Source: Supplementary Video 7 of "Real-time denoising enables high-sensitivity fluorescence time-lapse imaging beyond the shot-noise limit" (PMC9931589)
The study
The authors develop DeepCAD-RT, a self-supervised deep-learning method that removes noise from fluorescence time-lapse recordings, and test it on several kinds of two-photon imaging in living animals.

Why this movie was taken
It is part of the tests on migrating cells. Neutrophils were filmed by two-photon microscopy in the brain of awake, head-fixed wild-type (C57BL/6J) mice after acute brain injury caused by a craniotomy. They are labelled at the membrane with a green-fluorescent Ly-6G/Ly-6C antibody injected intravenously. The input here is the higher-photon detection channel (about tenfold more photons than the low-signal channel). A title card with a small inset comes first. The last frame has three regions (ROI #1 to #3) in columns: top row 'Raw data', bottom row 'DeepCAD-RT' (same data after processing). Yellow probably means brighter signal, not a second marker (not stated). Scale bar 5 µm. A clock (ΔT, seconds) reads 76.40 s in the last frame; the frame interval is not given for this movie. Any layouts in between were not checked.

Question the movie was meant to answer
What can be seen of the shape and behaviour of the neutrophils over time in the raw and in the processed recordings?

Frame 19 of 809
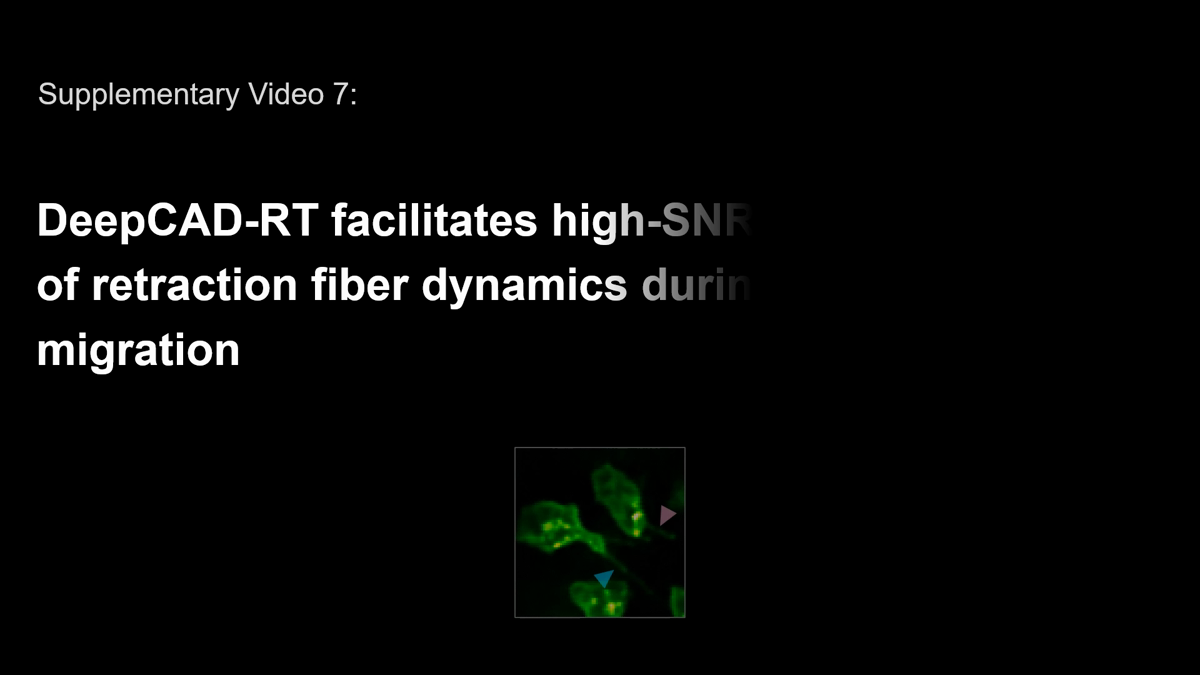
Neutrophils, the fast-crawling white cells that reach damaged tissue first, are gathered here in a mouse brain after a craniotomy. In neutrophils generally, damage signals and chemoattractants drive branched actin growth at a leading edge, while myosin II contracts the rear (the uropod) and pulls it off its adhesions. Where an adhesion holds as the body moves on, the membrane can be drawn into a thin tether, a retraction fibre. The Ly-6G/Ly-6C antibody binds surface proteins, so it outlines the cell and such tethers, although a tether holds so little membrane that its signal easily sinks into noise. The experiment asks whether denoising lets these fibres be followed over time.

The title card's inset catches at least three neutrophils already polarised or irregular in shape rather than round. One narrows from a broad body into a stalk that continues as a fine thread, and another has a fainter thread near its narrow end; arrowheads point to both. The threads fit the retraction fibres named in the title, but a still cannot show which way the cells move or exclude thin forward protrusions. Brighter spots cluster within the cells, probably internalised antibody in endosomes, though folded or clustered surface membrane would look similar.

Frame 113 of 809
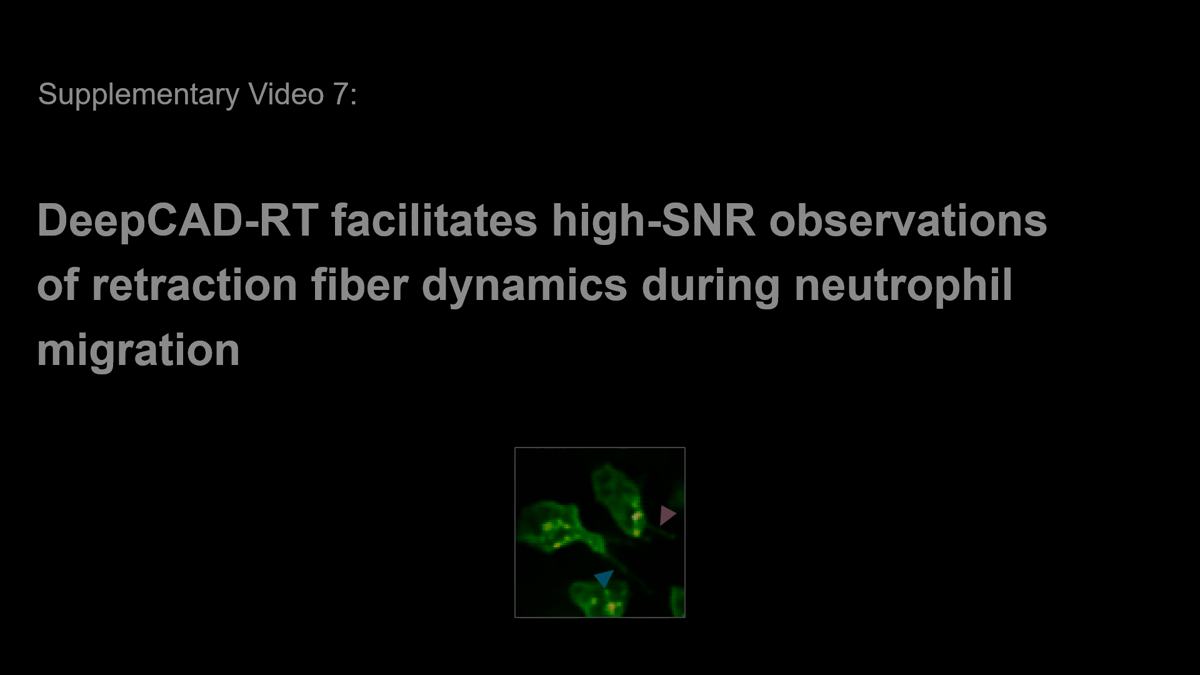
The neutrophils show no behaviour over this interval: every cell keeps the same outline, the same bright internal spots and the same threads, so the inset is a single still held on the title card. Living neutrophils crawling through injured tissue typically move by micrometres per minute and reshape their front within seconds, but no clock runs here, so this stillness says nothing about whether the cells had paused or the fibres were stable. The antibody signal brightens and dims together with the lettering, which is a fade of the card and not bleaching or loss of label from the membrane.

Whether the marked threads are retraction fibres therefore remains open. A trailing tether should lengthen as its cell body moves away from a fixed attachment point, then snap, recoil or be left behind, whereas a forward protrusion should extend ahead of the body.

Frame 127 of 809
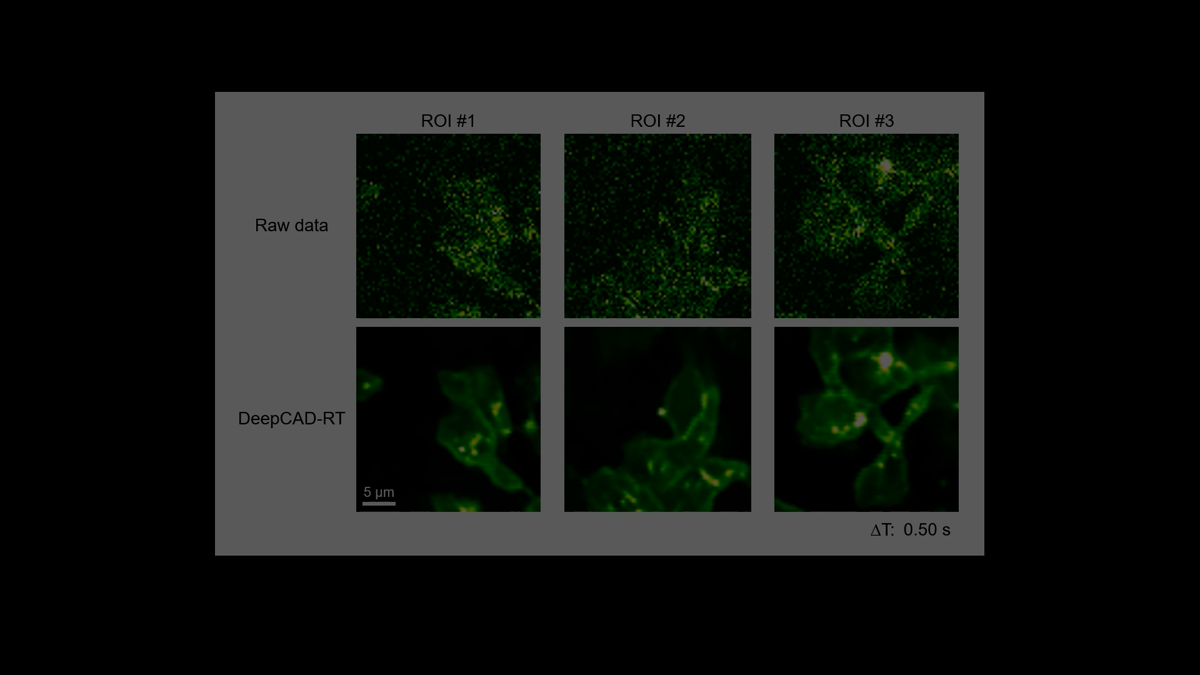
The neutrophils now appear in living recordings, crowded and pressed against one another in all three regions, with shapes far from the round form of a resting cell. In region 1 a broad body, perhaps of more than one cell, tapers into a stalk; in region 3 narrow processes meet at a crossing between wider bodies, either one cell's extensions or several cells in contact. Such shapes suit cells squeezing through tissue with polarised actin and myosin. The crowding probably reflects recruitment to the injury, but half a second on the clock shows no migration or direction yet.

In the raw recordings the antibody's photons are so sparse that cells are mostly diffuse patches; after processing, edges and bright internal spots emerge. The brightest spot in region 3 is recognisable in both. Finer outlines rest mainly on the processed data, which may smooth rapid changes. No thread can yet be identified confidently as a retraction fibre.

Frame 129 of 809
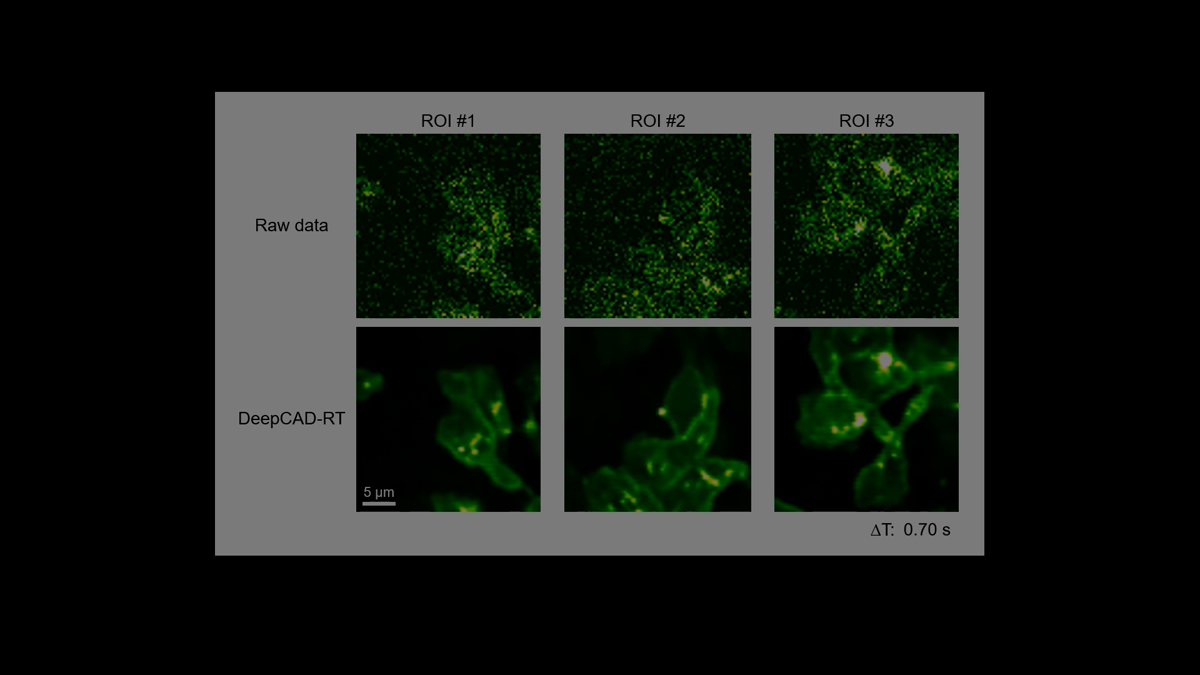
The neutrophils do not visibly move or reshape in these 0.2 s: their outlines, the tapering stalk in region 1 and the crossing processes in region 3 all stay in place. This is expected, because a neutrophil crawling at about 10 µm per minute, a typical speed in other tissues, would advance only some 0.03 µm, far less than these images can show. The stillness therefore does not mean the cells have stopped. The overall brightening is the panel fading in, not a gain of antibody signal.

The raw recording now supports more of the cells' bright spots. A second spot in region 3, the small spot at a cell's edge in region 2 and the cluster in region 1 stand out where the processed cells already carried them. Label is thus probably truly concentrated there, on folded membrane or in endosomes, and its changing raw visibility reflects chance photon arrival rather than vesicles appearing.

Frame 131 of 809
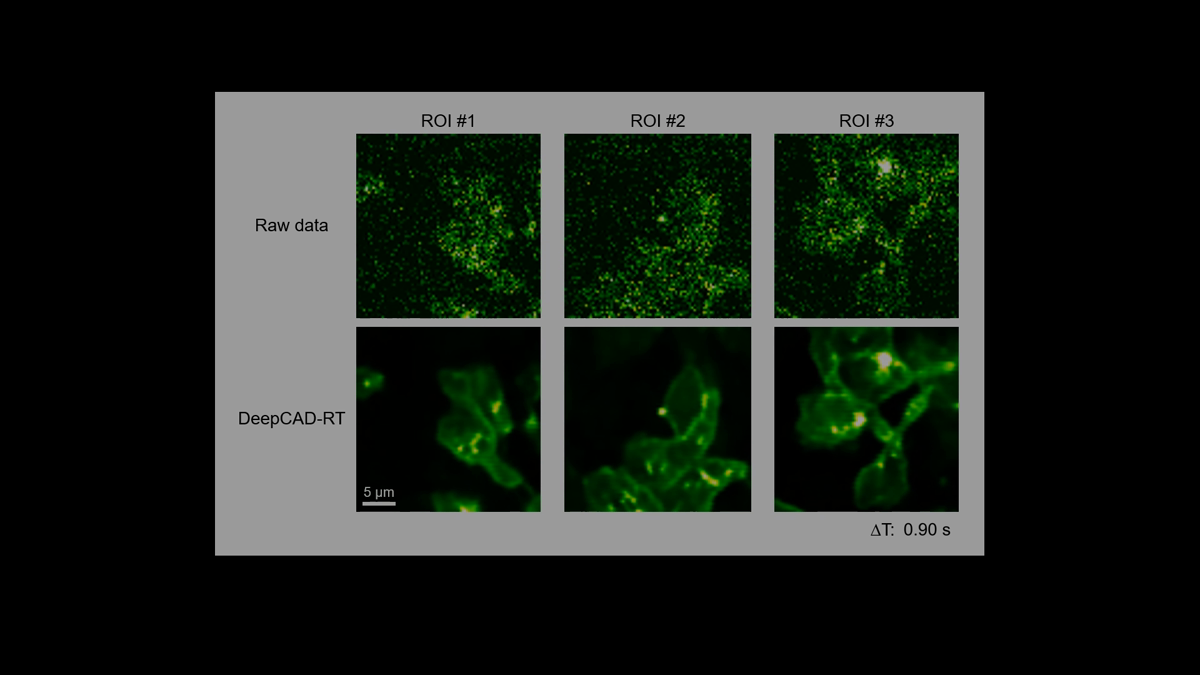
The neutrophils again hold their shape and position over 0.2 s, too short a step for crawling to show, so this says nothing about whether they are migrating or anchored. The continued brightening is still the panel fading in.

The processed cells show how the label is distributed. The upper cell in region 2 and the lower cell in region 3 have a brighter rim around a dimmer interior, as expected for an antibody held on the surface membrane and kept out of the nucleus and most of the cytoplasm.

In the raw data, the small spot at the cell edge in region 2 persists, and one near the crossing in region 3 now stands out, while that region's second spot is less distinct. Because the processed cells keep all three, this is probably photon chance rather than vesicle traffic, although processing could also hide brief changes.

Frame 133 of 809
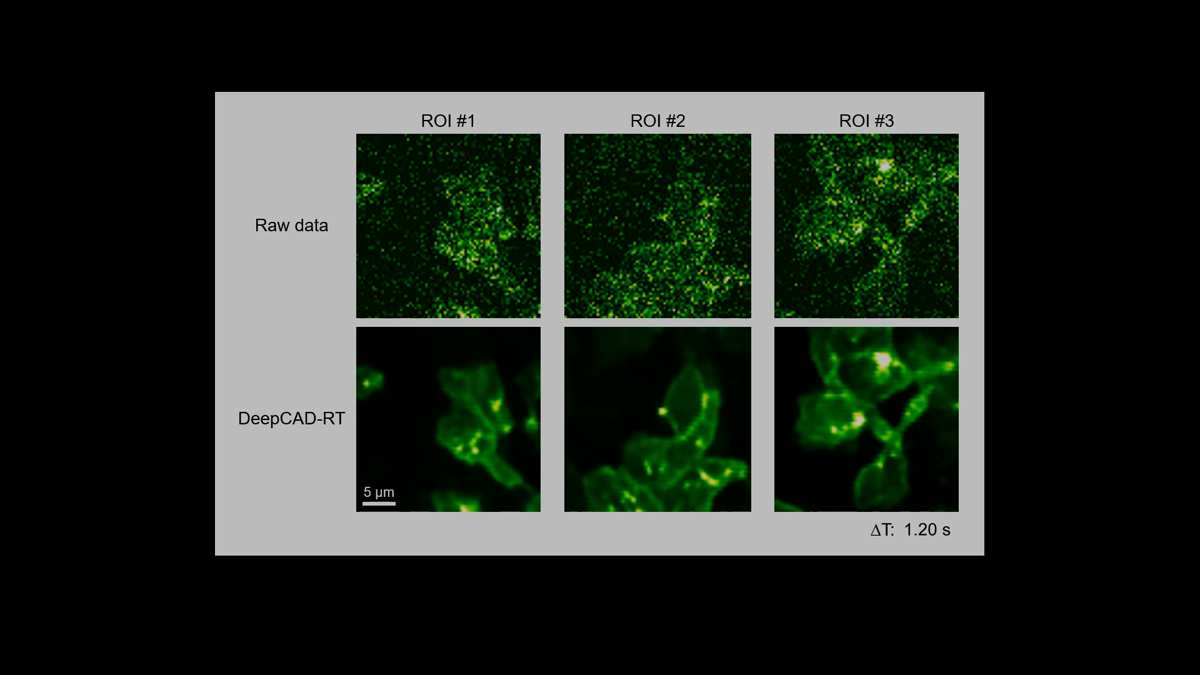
The neutrophils keep their overall shape and position through another 0.3 s on the clock, still too short for crawling to show. The tip of the stalk in region 1 looks slightly narrower in the processed cells, but the raw signal there is too sparse to tell a real change of the membrane from noise.

The new evidence concerns structure. In region 3 the raw recording now hints at the crossing itself, with one process running obliquely into it and the wider body below joined to it, matching the processed cells. The narrow processes are therefore probably real membrane and not produced by the processing. Whether they belong to one stretched cell or to several touching cells remains open, as does whether any is a trailing tether.

The raw spot near that crossing has faded while the processed cells keep it, which again fits chance photon arrival better than a vesicle leaving.

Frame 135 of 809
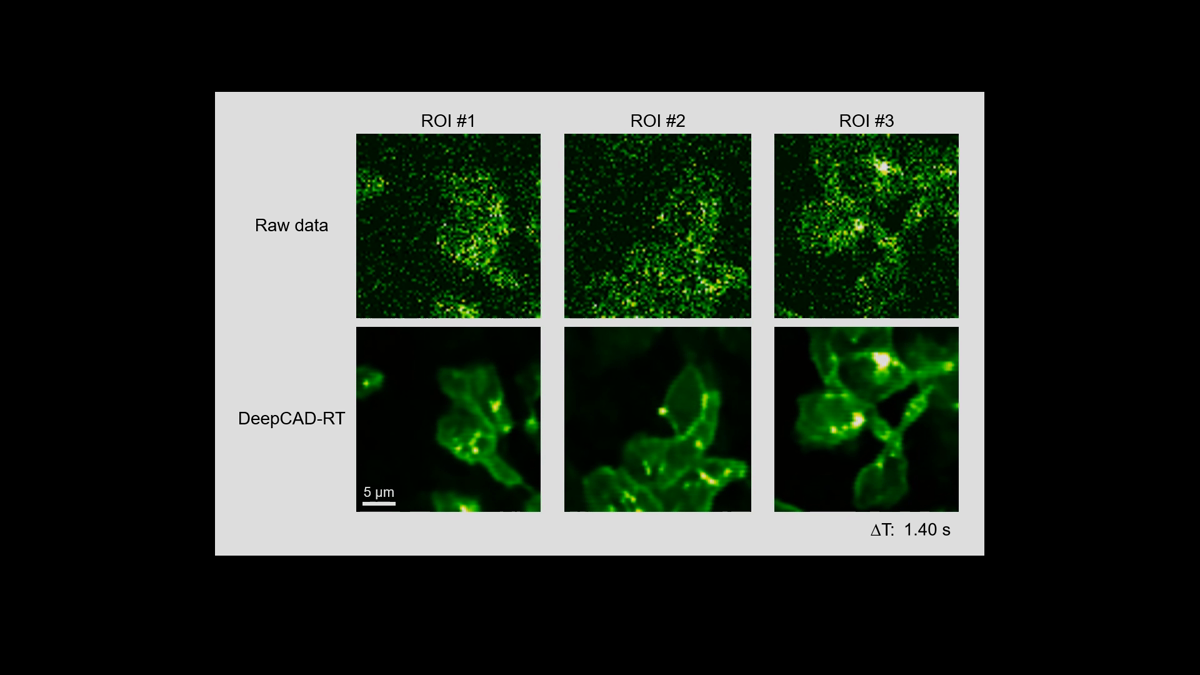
The neutrophils do not visibly move or reshape over another 0.2 s, and the brightening is still the panel fading in. The stalk in region 1 keeps its width and length in the processed cells, so the slight narrowing of its tip noted before has not continued and was probably fluctuation rather than the rear of a cell contracting.

The raw recording gives that stalk support of its own: signal along it is about three times that of the cell-free area nearby, as in the preceding frames. The stalk is therefore probably real membrane. It is still as wide as a small process and much thicker than a tether, so it could be a uropod, a protrusion or part of a neighbouring cell.

In region 3 the second spot is distinct again in the raw data while the processed cells held it throughout, as expected if the label stays in place and only photon counts vary.

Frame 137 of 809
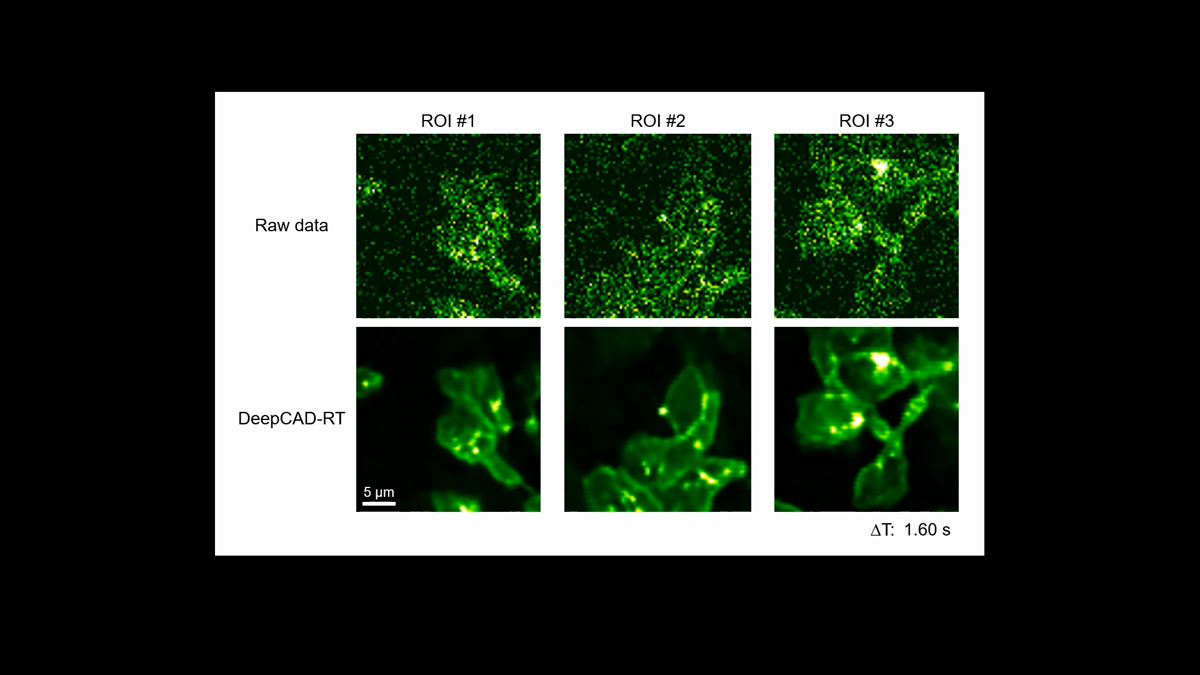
The neutrophils still hold their shape and position. At the 10 µm per minute assumed earlier, a cell would have advanced only about 0.3 µm by 1.6 s, still hard to detect, so slow crawling and anchorage cannot yet be told apart. The panel's fade-in now looks complete, so later brightness changes could reflect label, focus or cell movement.

The stalk in region 1 gains support, because raw photons again line up along it below the cell body. Noise alone would be unlikely to repeat in the same place, so the stalk is probably real membrane, though whether it is a rear or a front remains open.

The raw edge spot in region 2 is clear again, while region 3's second spot has dimmed. The processed cells keep both, which again suggests that label stays in place while photon counts vary, although the processing may itself favour such steadiness.

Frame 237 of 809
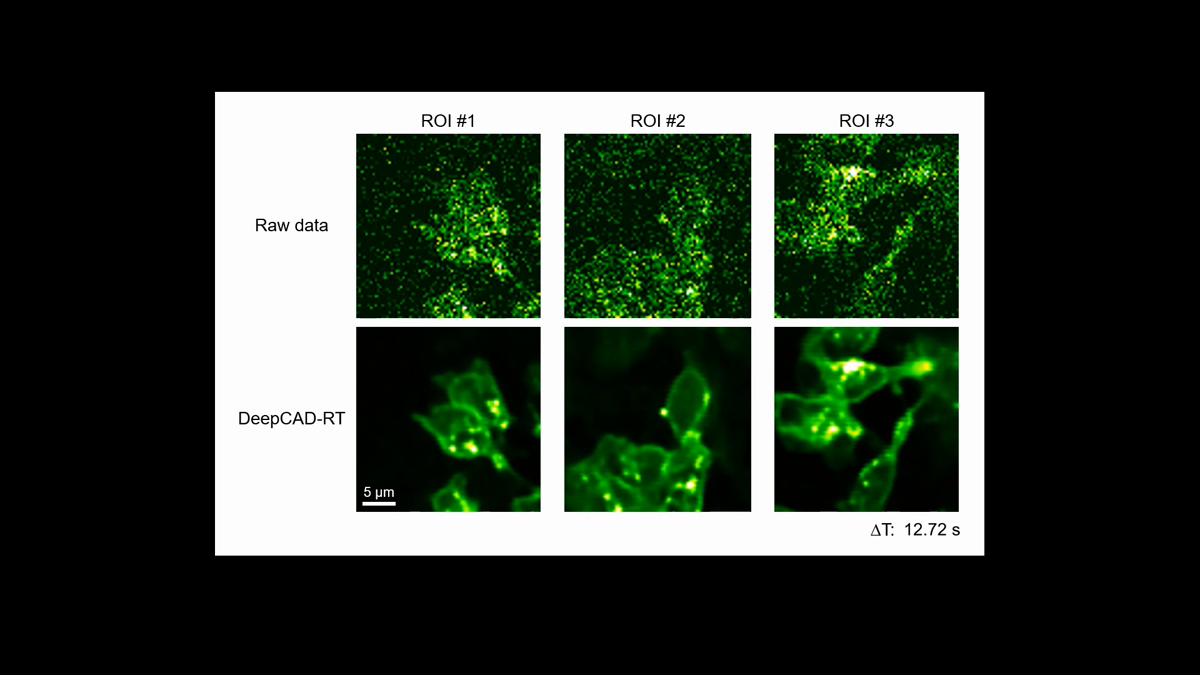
The neutrophils are now visibly remodelling, with processes withdrawing over seconds. In region 3 the crossing comes apart early: the link to the left-hand cell breaks by about 3.4 s, and its rounded stump draws back into that cell. The oblique process and lower body remain joined and become a slender spindle, so the crossing was probably two touching cells. The raw data show the same gap and spindle.

In region 1 the stalk shrinks to a bright knob trailing a faint thread, while a pointed process grows from the opposite side of the cell mass. If this is one cell, actin growth is probably advancing that side while myosin II contracts the rear, making the thread a candidate retraction fibre. In region 2 the strip beside the upper cell withdraws downward, but its edge spot stays put, which argues against a general focus shift, though single processes could leave the plane.

Some processes withdraw by several micrometres, faster than the crawling speed assumed earlier, so that estimate was a poor guide to shape change.

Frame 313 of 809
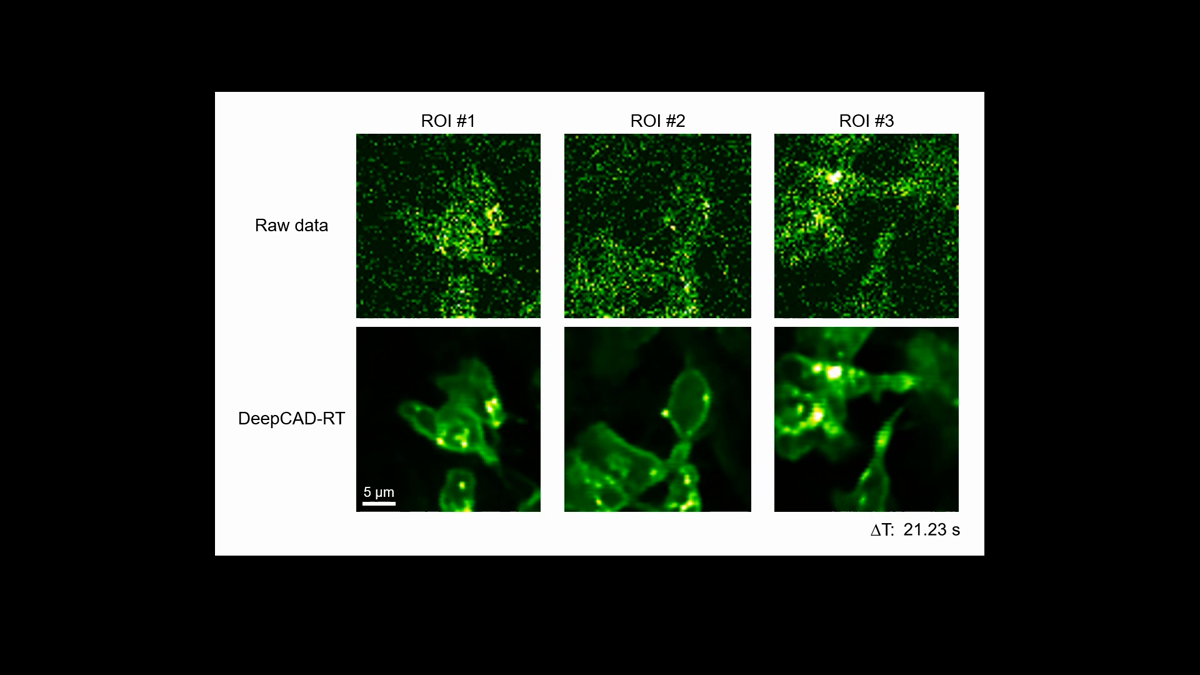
The neutrophils keep remodelling, and region 3 now shows a thread thin enough to be a retraction fibre. The upper end of the spindle narrows into a thread by about 14 s, leaving a bright bead below it. The bead then shifts by about 4 µm, but the visible thread stays 8 to 9 µm long because its tip shifts with it, as far as the haze beside the upper cell lets the tip be followed. The tip therefore does not look fixed in place, and shared tissue drift or movement of both ends explains the shift better than a body crawling away from a held anchor. Raw photons line up along the thread, so it is probably real membrane.

In region 1 the process opposite the knob broadens into a rounded lobe, probably through actin-driven growth. The knob becomes a blunt stub, and its thread dims but has not gone: a faint line remains, and raw photons added over about two seconds follow it.

In region 2 the junction below the upper cell stretches into a narrow neck as the lower mass reshapes. The upper cell and its edge spot stay put, suggesting local pulling or withdrawal.

